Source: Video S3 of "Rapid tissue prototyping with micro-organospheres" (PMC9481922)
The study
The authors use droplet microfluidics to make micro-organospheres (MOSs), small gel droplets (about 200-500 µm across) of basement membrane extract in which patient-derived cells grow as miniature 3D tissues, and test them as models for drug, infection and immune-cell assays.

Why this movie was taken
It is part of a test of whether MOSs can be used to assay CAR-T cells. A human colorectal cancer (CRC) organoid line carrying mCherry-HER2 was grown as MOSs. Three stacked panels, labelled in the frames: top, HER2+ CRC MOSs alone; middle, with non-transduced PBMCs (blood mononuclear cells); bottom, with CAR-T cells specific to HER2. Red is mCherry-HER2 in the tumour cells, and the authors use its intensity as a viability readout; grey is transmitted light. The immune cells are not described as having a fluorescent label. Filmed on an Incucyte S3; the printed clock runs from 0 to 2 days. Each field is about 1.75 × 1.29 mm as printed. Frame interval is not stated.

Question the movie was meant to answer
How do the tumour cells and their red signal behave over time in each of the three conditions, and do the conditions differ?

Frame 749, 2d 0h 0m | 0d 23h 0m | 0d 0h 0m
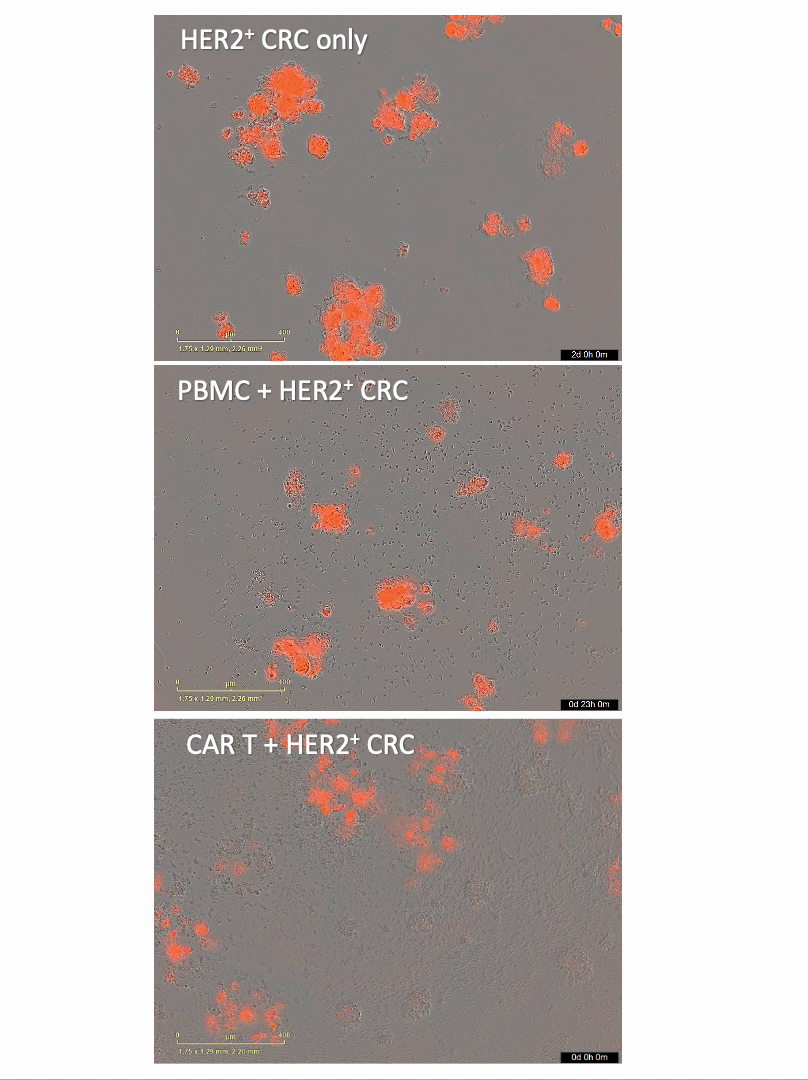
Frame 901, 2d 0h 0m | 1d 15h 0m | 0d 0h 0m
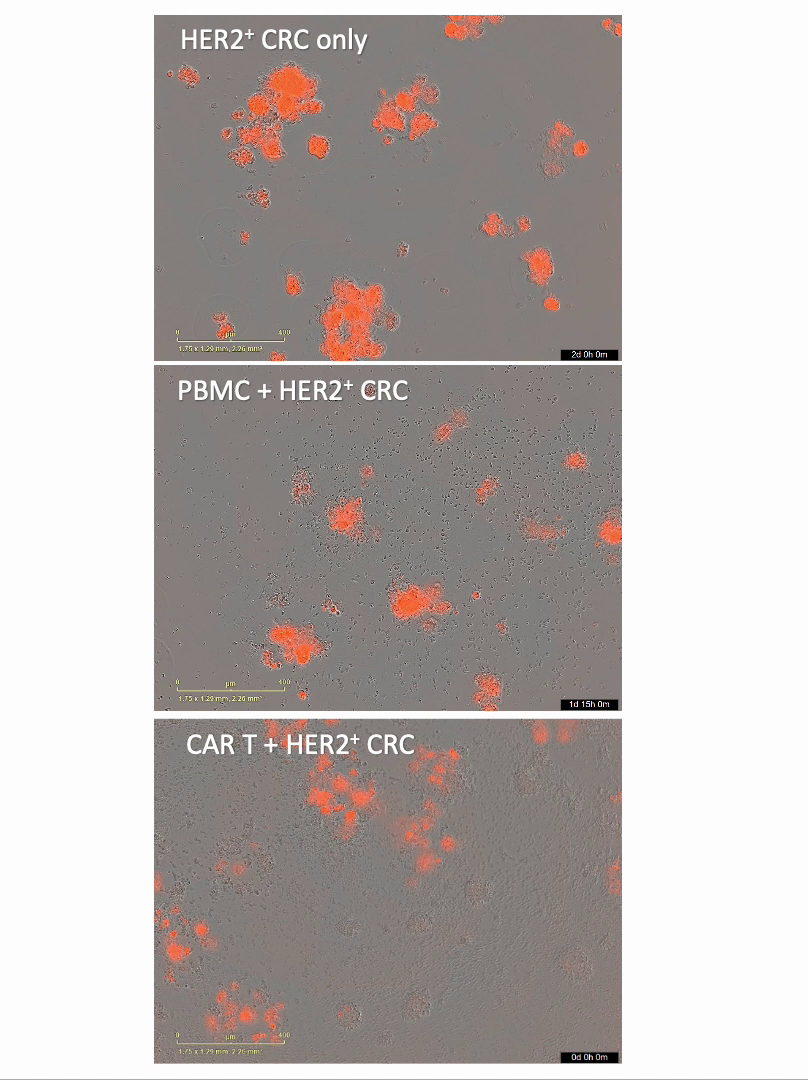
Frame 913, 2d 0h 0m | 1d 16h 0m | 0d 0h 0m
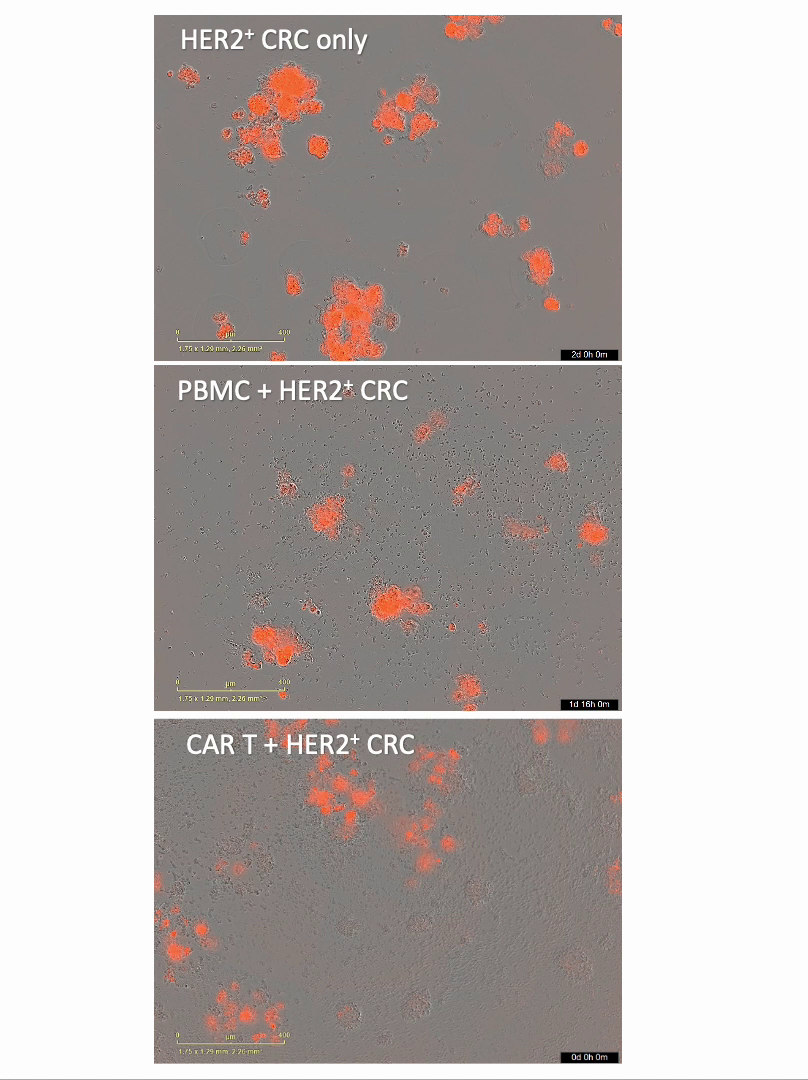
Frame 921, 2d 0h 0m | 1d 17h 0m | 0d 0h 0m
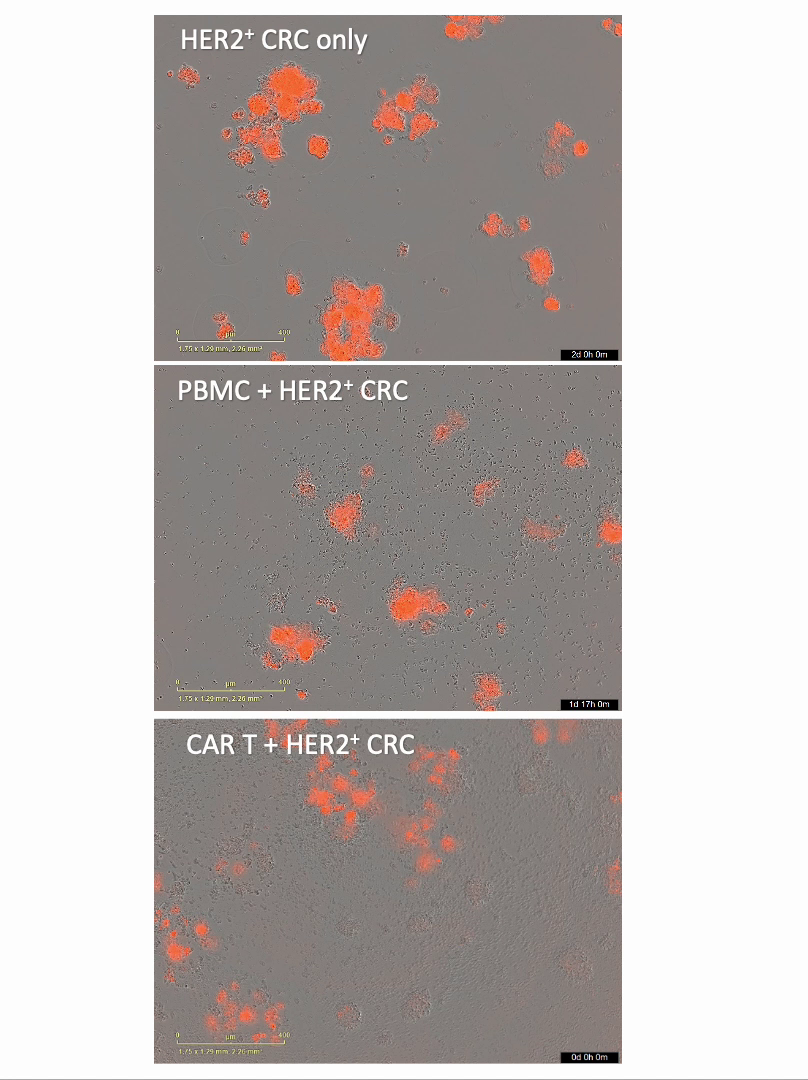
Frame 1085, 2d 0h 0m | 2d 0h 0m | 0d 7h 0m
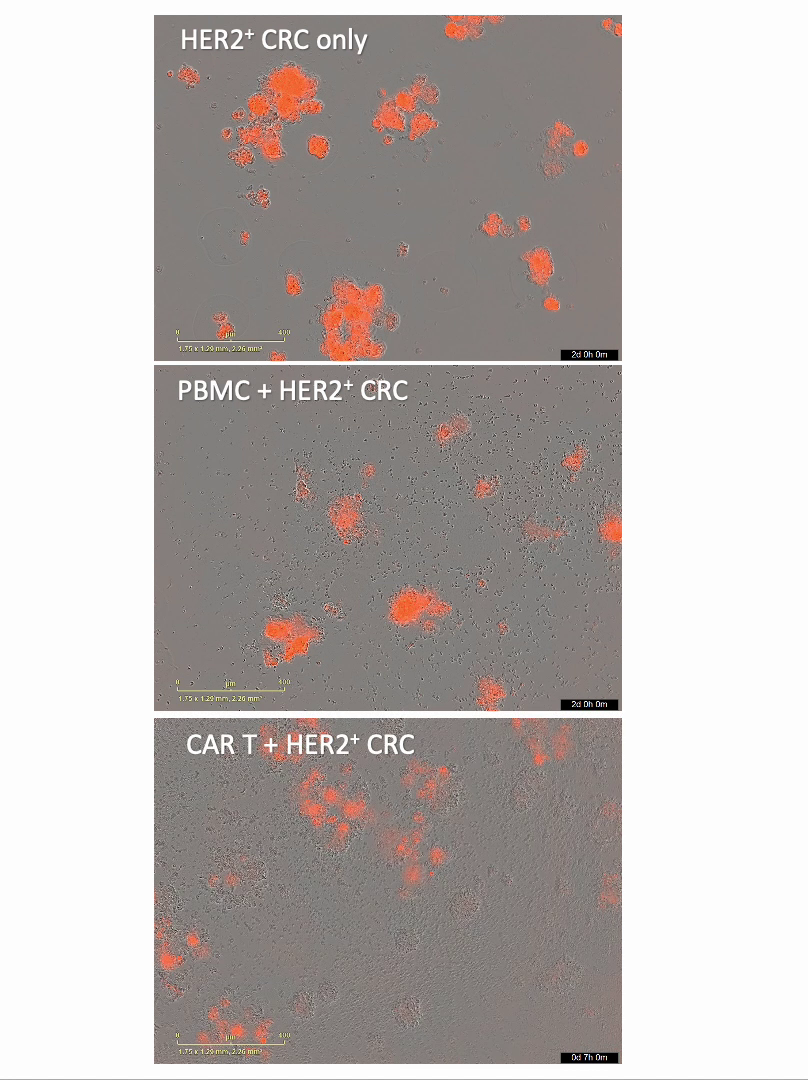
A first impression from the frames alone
One main PBMC-well cluster frays into grains while its large neighbours stay solid. Seen: this body is compact and uniformly bright through about frame 815. It then develops a spiky outline and by about 41-48 h is a dimmer, speckled mass with scattered mCherry grains around it. The central and lower-left bodies stay dense. The notes treated the main bodies as preserved, so this late loss in a large cluster was underweighted. It could be local alloreactive attack, cell shedding or scattering, or a focus or tilt change. It coincides with thicker grains around tumour and with the reporter plateau.

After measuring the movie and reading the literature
One tumour clump loosens among ordinary blood cells
In one control well where tumour clumps sit with unmodified blood immune cells, one of the three main clumps dims and becomes ragged over the second day while the two larger ones stay bright; whether the immune cells cause this is untested.

In the PBMC control well, one of three main tumour clusters loosens during the second day while the other two stay dense. The first reader saw this correctly. Its cause is untested: there is no immune-cell label, death dye, z-stack or second PBMC field.

The upper-left cluster is bright and compact until about 24 h. Its core brightness then falls from about 170 to 118 as its outline grows. Summed red drops 31% in the inner 10 pixels but 14-17% over 30-45 pixels, and in a wide box it merely returns to its earlier level. Spreading is the larger part; net loss may be small. The central neighbour gains 5-10% and the lower-left one brightens at its core, so this is not bleaching or a display change.

Focus cannot be fully excluded. I first argued that retained red texture ruled it out. That test failed its control: the texture largely follows overlaid grains, and hazy CAR-T clusters score as high. What remains is that blur alone does not lose red over 30-45 pixels, and that a narrow bright bead, about one cell wide, separates from the lower edge by 48 h. I put focus or axial movement at about 20%.

The cluster is not alone. Four of nine boxed bodies lose more than a fifth of their bright level, one partly by moving out of its box. In the tumour-only panel none of 14 bodies does so in its second day; in the CAR-T panel 10 of 11 lose summed red, the exception being a tracking failure. Dark grains beside the fraying cluster rise from 5.4% to 8.9%, against 5.6% to 6.3% beside the central one, and exceed it at 12 of 14 late time points. This is one pair of clusters, and grains could be debris.

By inference, PBMC contact is a plausible cause (about 45%), for example low-level attack by unmatched cells. Live scattering or matrix softening is the main rival (about 35%). The tumour-only panel cannot separate these.

The paper reports rising red with PBMCs. Fig. 4F prints this field, ragged cluster included, without comment, and Fig. 4G shows the pooled curve flattening near 40 h. Methods average five images with a 500 µm2 floor, which might drop small fragments.

Uneven killing among organoids of one culture is published, as is cytotoxicity from mismatched, pre-activated PBMCs. What is left is one further instance, useful as a caution that a pooled control curve can hide clusters with opposite fates.

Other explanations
1. Focus, tilt or axial movement of A as main cause (~20%). For: blur of about 6-8 px nearly reproduces the fall at 10 and 20 px and the area rise, and the texture argument failed. Against: blur does not reproduce the 30-45 px losses; the edge bead is narrow and bright at 48 h; grains around A sharpen. The overlay could drop faint haze, so the sum argument is not decisive.

2. Live tumour cells flattening or scattering, or matrix softening, without killing (~35%). For: area grows, wide box almost conserves red. Against: large CRC-only clusters stay compact. But CRC-only lacks PBMCs, so it cannot separate attack from crowding, medium or matrix effects.

3. Bleaching, illumination or display change (<3%). Against: B and C's core hold or brighten in the same frames.

4. Bright-end compression in the overlay makes percentages approximate; by itself it cannot make A alone dim.

5. A faint sphere already to the right of A contributes some scattered red, so not all grains came from A.

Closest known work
Nearest: PMC9849137, BEHAV3D (opened). Killing kinetics vary between single organoids of one culture, unrelated to starting size and stable by subclone; alloreactivity is lost on depleting non-engineered T cells. Same: uneven fate within one culture. Differs: engineered T cells, tracked imaging, mainly breast cancer organoids.

PMC9381772 (opened): HLA-mismatched, pre-activated PBMCs or T cells are cytotoxic to cholangiocarcinoma organoids, varying by line. PMC13560153 (opened): allogeneic CD3/CD28-activated PBMCs disrupt 3 of 6 gastric lines at 48 h; a later paper, between lines. PMC11850476 (opened): Incucyte tracking of PDAC organoids with HLA-matched PBMCs; method only. PMC8771540 (opened): returned passages did not describe this event. PMC9481922 (opened): source; same field, pooled rise only.

Left as new: only this instance, 1 of 3 main clusters in a non-transduced PBMC control, cause unknown.

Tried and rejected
Withdrawn: red texture as evidence against defocus (failed control). Uniform dimming (scaling 0.85 or 0.75): does not match the larger area. Illumination or display change: rejected by B and C's core. Automatic tracking of C: failed, replaced by boxes. That only A frays: rejected, 4 of 9 bodies. Frames after ~991 are a frozen last image in this panel. Size dependence: too few bodies to test.

